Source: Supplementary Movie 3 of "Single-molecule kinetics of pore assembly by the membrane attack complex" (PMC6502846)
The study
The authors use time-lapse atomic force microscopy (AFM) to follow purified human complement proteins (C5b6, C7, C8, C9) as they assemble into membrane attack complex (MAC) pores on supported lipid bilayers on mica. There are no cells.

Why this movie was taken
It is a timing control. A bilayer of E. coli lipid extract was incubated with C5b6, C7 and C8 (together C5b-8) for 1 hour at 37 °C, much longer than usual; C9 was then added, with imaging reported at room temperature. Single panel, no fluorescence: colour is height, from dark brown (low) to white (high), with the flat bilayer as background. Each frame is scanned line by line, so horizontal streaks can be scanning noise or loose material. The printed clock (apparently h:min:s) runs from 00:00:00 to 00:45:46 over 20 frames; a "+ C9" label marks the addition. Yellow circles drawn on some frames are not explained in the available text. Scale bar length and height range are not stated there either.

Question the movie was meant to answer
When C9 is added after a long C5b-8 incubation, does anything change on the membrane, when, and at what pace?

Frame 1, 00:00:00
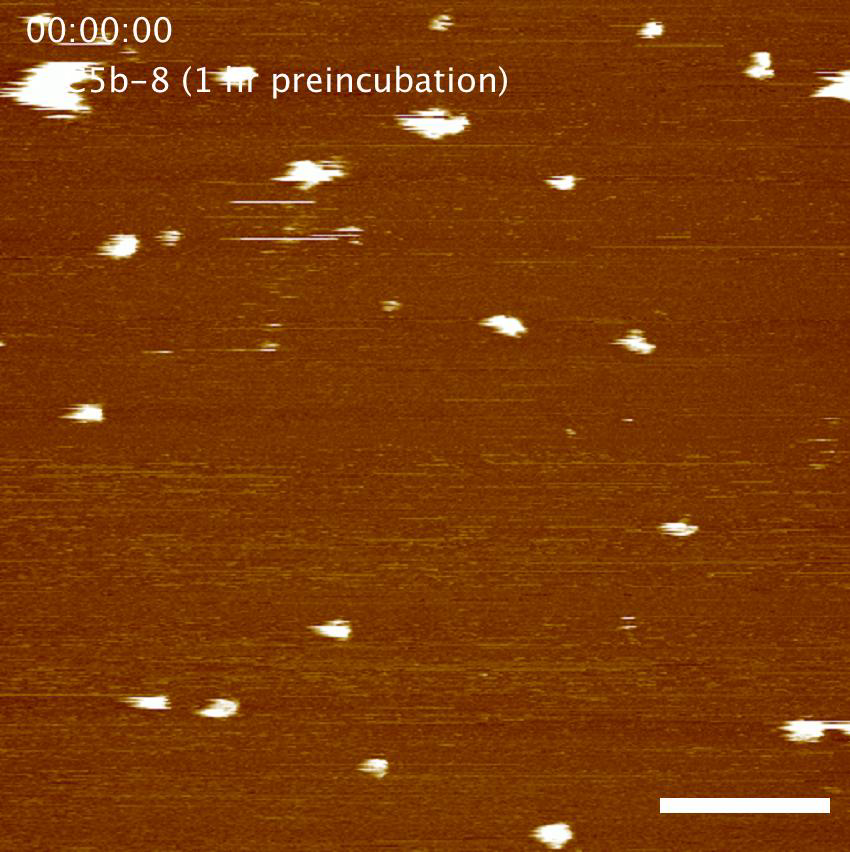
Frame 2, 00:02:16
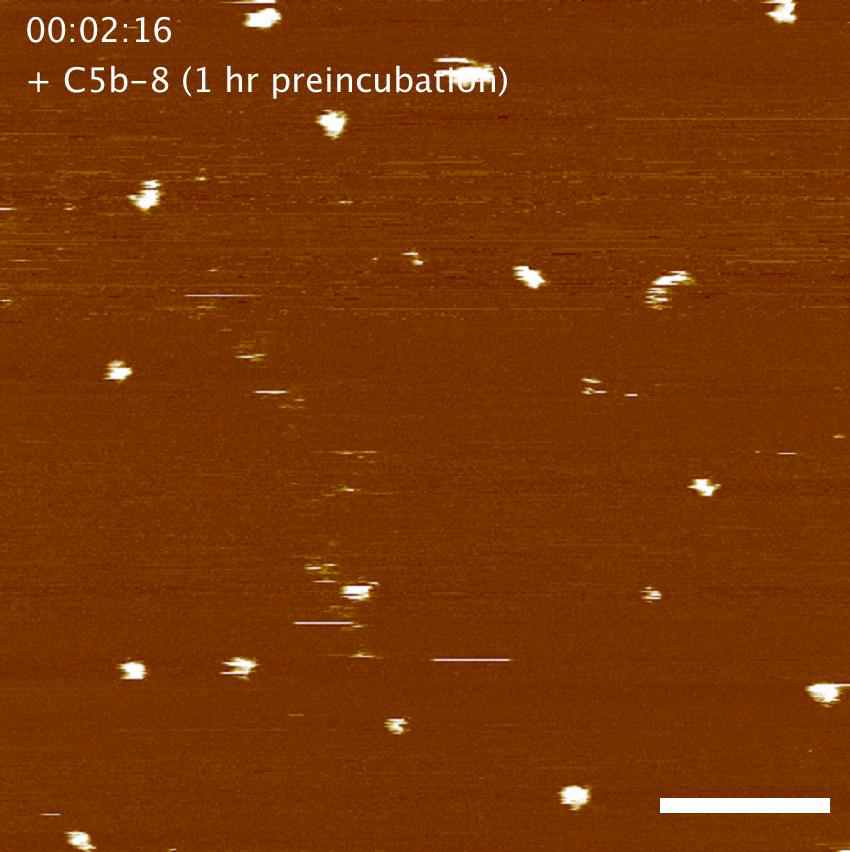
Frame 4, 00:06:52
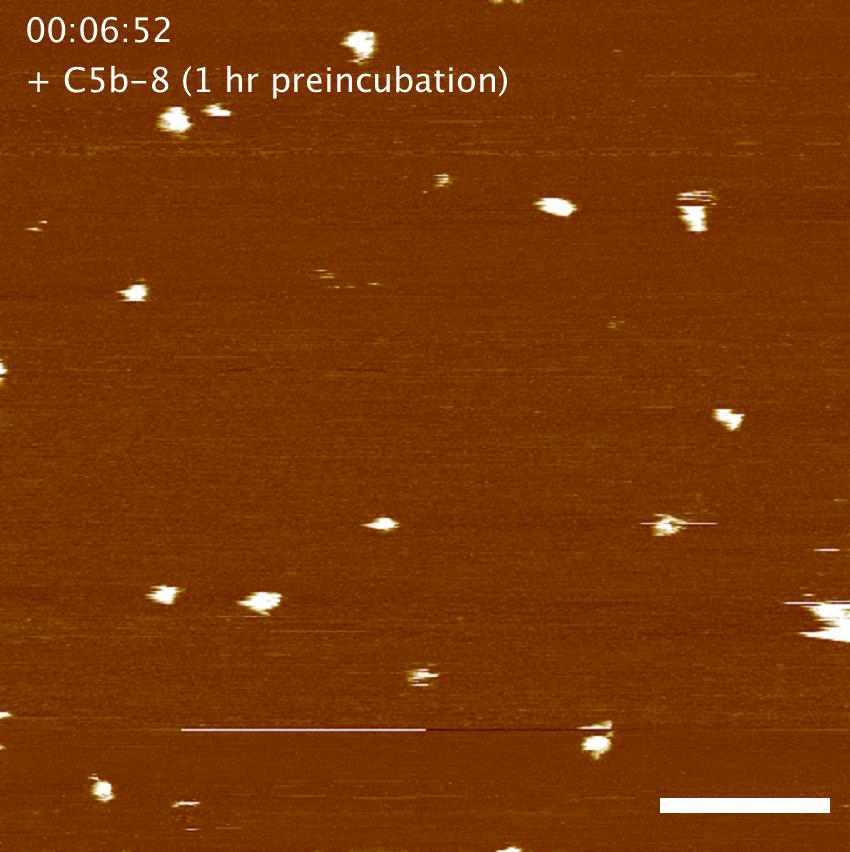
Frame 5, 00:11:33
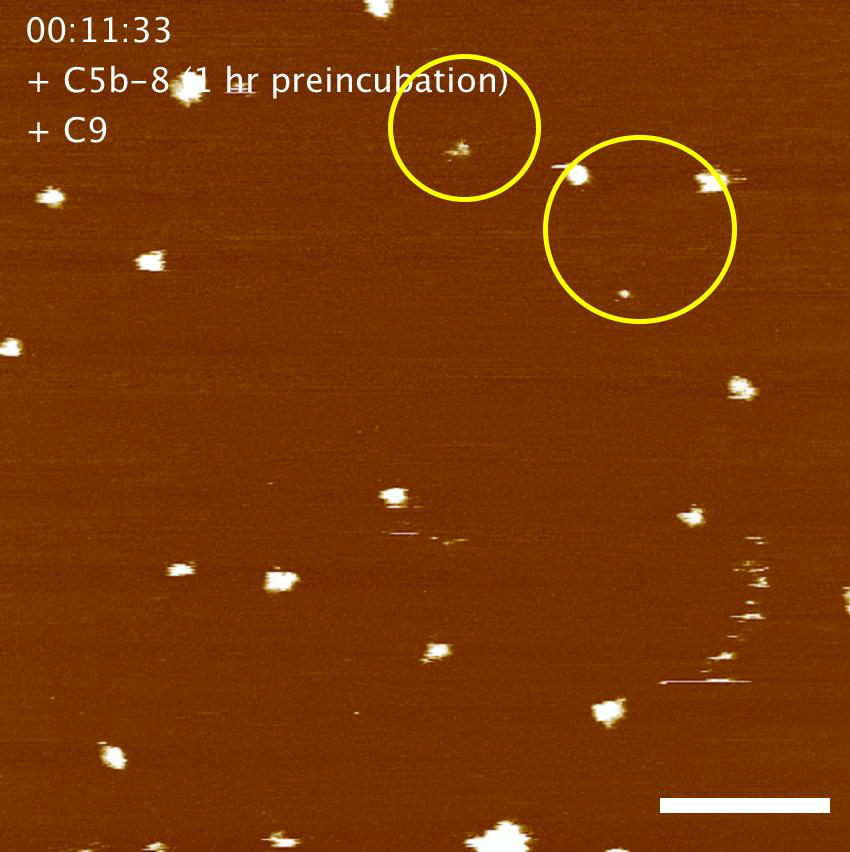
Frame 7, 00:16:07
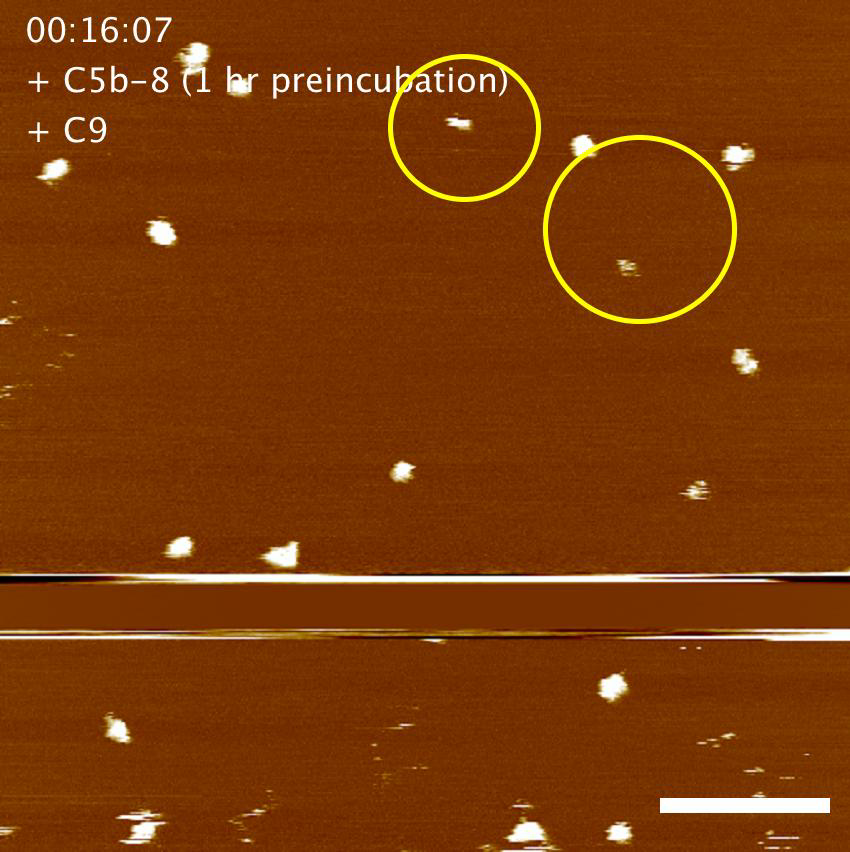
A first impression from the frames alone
Faint, poorly tracked spots seen before C9 mark two of the sites that later gain area. Seen: weak streaky features sit at both sites before the C9 label, move with the drifting field, and become compact bodies afterwards. Established: C5b-8 is the platform that C9 extends, and mobile or weakly inserted complexes image poorly. Inference: these spots may be individual C5b-8 or small C5b-8 clusters already held at a fixed place, so AFM would show where a pore will form before C9 arrives. Loosely stuck protein that later sticks more firmly is the main alternative, and two sites are too few to decide.

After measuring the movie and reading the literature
Faint spots before some immune pores form
In one movie, five of six faint specks seen just before the last complement protein was added sat where pore-sized bodies later stood, at least two of them rings, but half of all later bodies had no visible speck and a second movie did not repeat it.

What could not be tested comes first. No component is labelled, no C9-free run continues alongside, and the files hold display colours and not heights. What the spots are made of, and whether C9 causes their growth, is therefore inference. One repeat also came out against the idea: in Movie 1, none of 3 trackable spots seen before C9 became a clear full pore. That movie was imaged fast, which the authors say hides early assemblies.

The membrane attack complex is built in order: C5b-8 settles on the membrane, then C9 adds subunits to close a pore. The first reader saw faint streaks at two sites before C9. They are real: 2 of 2 sites show signal in all four pre-C9 frames, against 0 of 1,991 background boxes. One stays put. The other wanders by about 20 pixels before becoming compact. Both end as large as older bodies, though older bodies broaden too, so part of the gain is probably imaging. Neither resolves as a ring, and a neighbouring spot grew eightfold before C9 arrived, as the reported aggregation would predict.

Movie 2, at 37 C, is more telling. Of six truly faint spots in its last pre-C9 frame, five lie within 9 pixels of a later body and one leads nowhere. The dimmer half, tested formally, gives 8 of 9 against 0.55 expected by random placement. Spots seen in two successive frames end at a body in 6 of 7 cases; those seen once, in 2 of 11. Of the five followed individually, at least two later show a central hole. This fits C5b-8 held near one place and then extended by C9. It is one bilayer, and the splits were chosen after looking.

The limits are large. Sixteen of 32 later bodies in that field had no visible predecessor, so the spots do not forecast most new pores. One spot there became a large body under C8 alone, so growth is not proof of a pore.

The authors report stable, barely detectable precursors and a fixed-platform model. Their Supplementary Fig. 10 shows the faint speck at 410 s, before C9, without comment. What seems left as new is the site-by-site link and its counts, in one movie, within a model already in print. A labelled C8 and a C9-free continuation would decide it.

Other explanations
1. C5b-8 aggregation regardless of C9, or loose protein sticking more firmly: about 25% for Movie 2, about 40% for the two main-movie sites. For: two C9-independent growth events and the paper's own statement that C5b-8 aggregates in this sample. Against: the Movie 2 C9-free body ended larger, 684-754 px and no visible hole, while followed spots ended at 276-549 px and at least 2 of 5 as rings.
2. Tip or imaging change makes unchanged objects look bigger: about 5% as the whole story. For: older bodies broaden by 20-95%. Against: the two sites rise about 4-16 fold.
3. Chance overlap with mobile streaks: below 5%. Against: 0 of 1,991 background boxes and the placement null. For: one faint Movie 2 spot (380,248) was transient and led nowhere.
4. C9 already present in the 'pre-C9' frames: under 2%. Supplementary Fig. 10 labels 410 s as C5b-8 and C9 at 690 s; the specks are in the 410 s panel.

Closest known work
Nearest opened: PMC6502846 (the source): stable precursors and, separately, pores; the site-by-site link with its hit and miss counts is what is left as new. PMC12500384 (opened, passages): C9 and inhibitors bind preformed C5b-8 in wells and on red cells; same order of events, no positions. PMC6804747 (opened, passages): AFM of complement pores in cells; no stepwise precursors in the passages read. Abstract or opening only: PMC6294249 (cryo-EM, C5b6 as platform for assembly), PMC9935631 (cryo-EM of CD59-stalled C5b8 and C5b9), PMC7351214 (C5b-7 anchoring needed for bacterial killing), PMC9418332 (high-speed AFM of perforin-2 pre-pore to pore).

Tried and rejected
A first grid test mixed faint spots with big bodies; replaced by body-free sites. A first weak/strong split of Movie 2 by area gave weak hits of 2 of 3 in frame 9, 3 of 13 in frame 8, 2 of 4 in frame 7, 4 of 8 in frame 6 and 4 of 6 in frame 5 (null means 0.2-0.7), and only 1 of 15 new bodies with a weak precursor; it had put several faint spots among 'strong'. It was replaced by integrated signal and persistence, both chosen after seeing the data, so they are exploratory. Movie 1 failed as a large test: few landmarks before C9 and disturbed frames at addition. There (800,118) faded by frame 165 (later values are text overlap), P1 became a partial body under the text, P2 stayed faint until lost; P3 and P4, faint in the first frames after C9, became large bodies but were outside the field before it. Automatic alignment of Movie 1 and of late Movie 2 frames was checked only by eye.

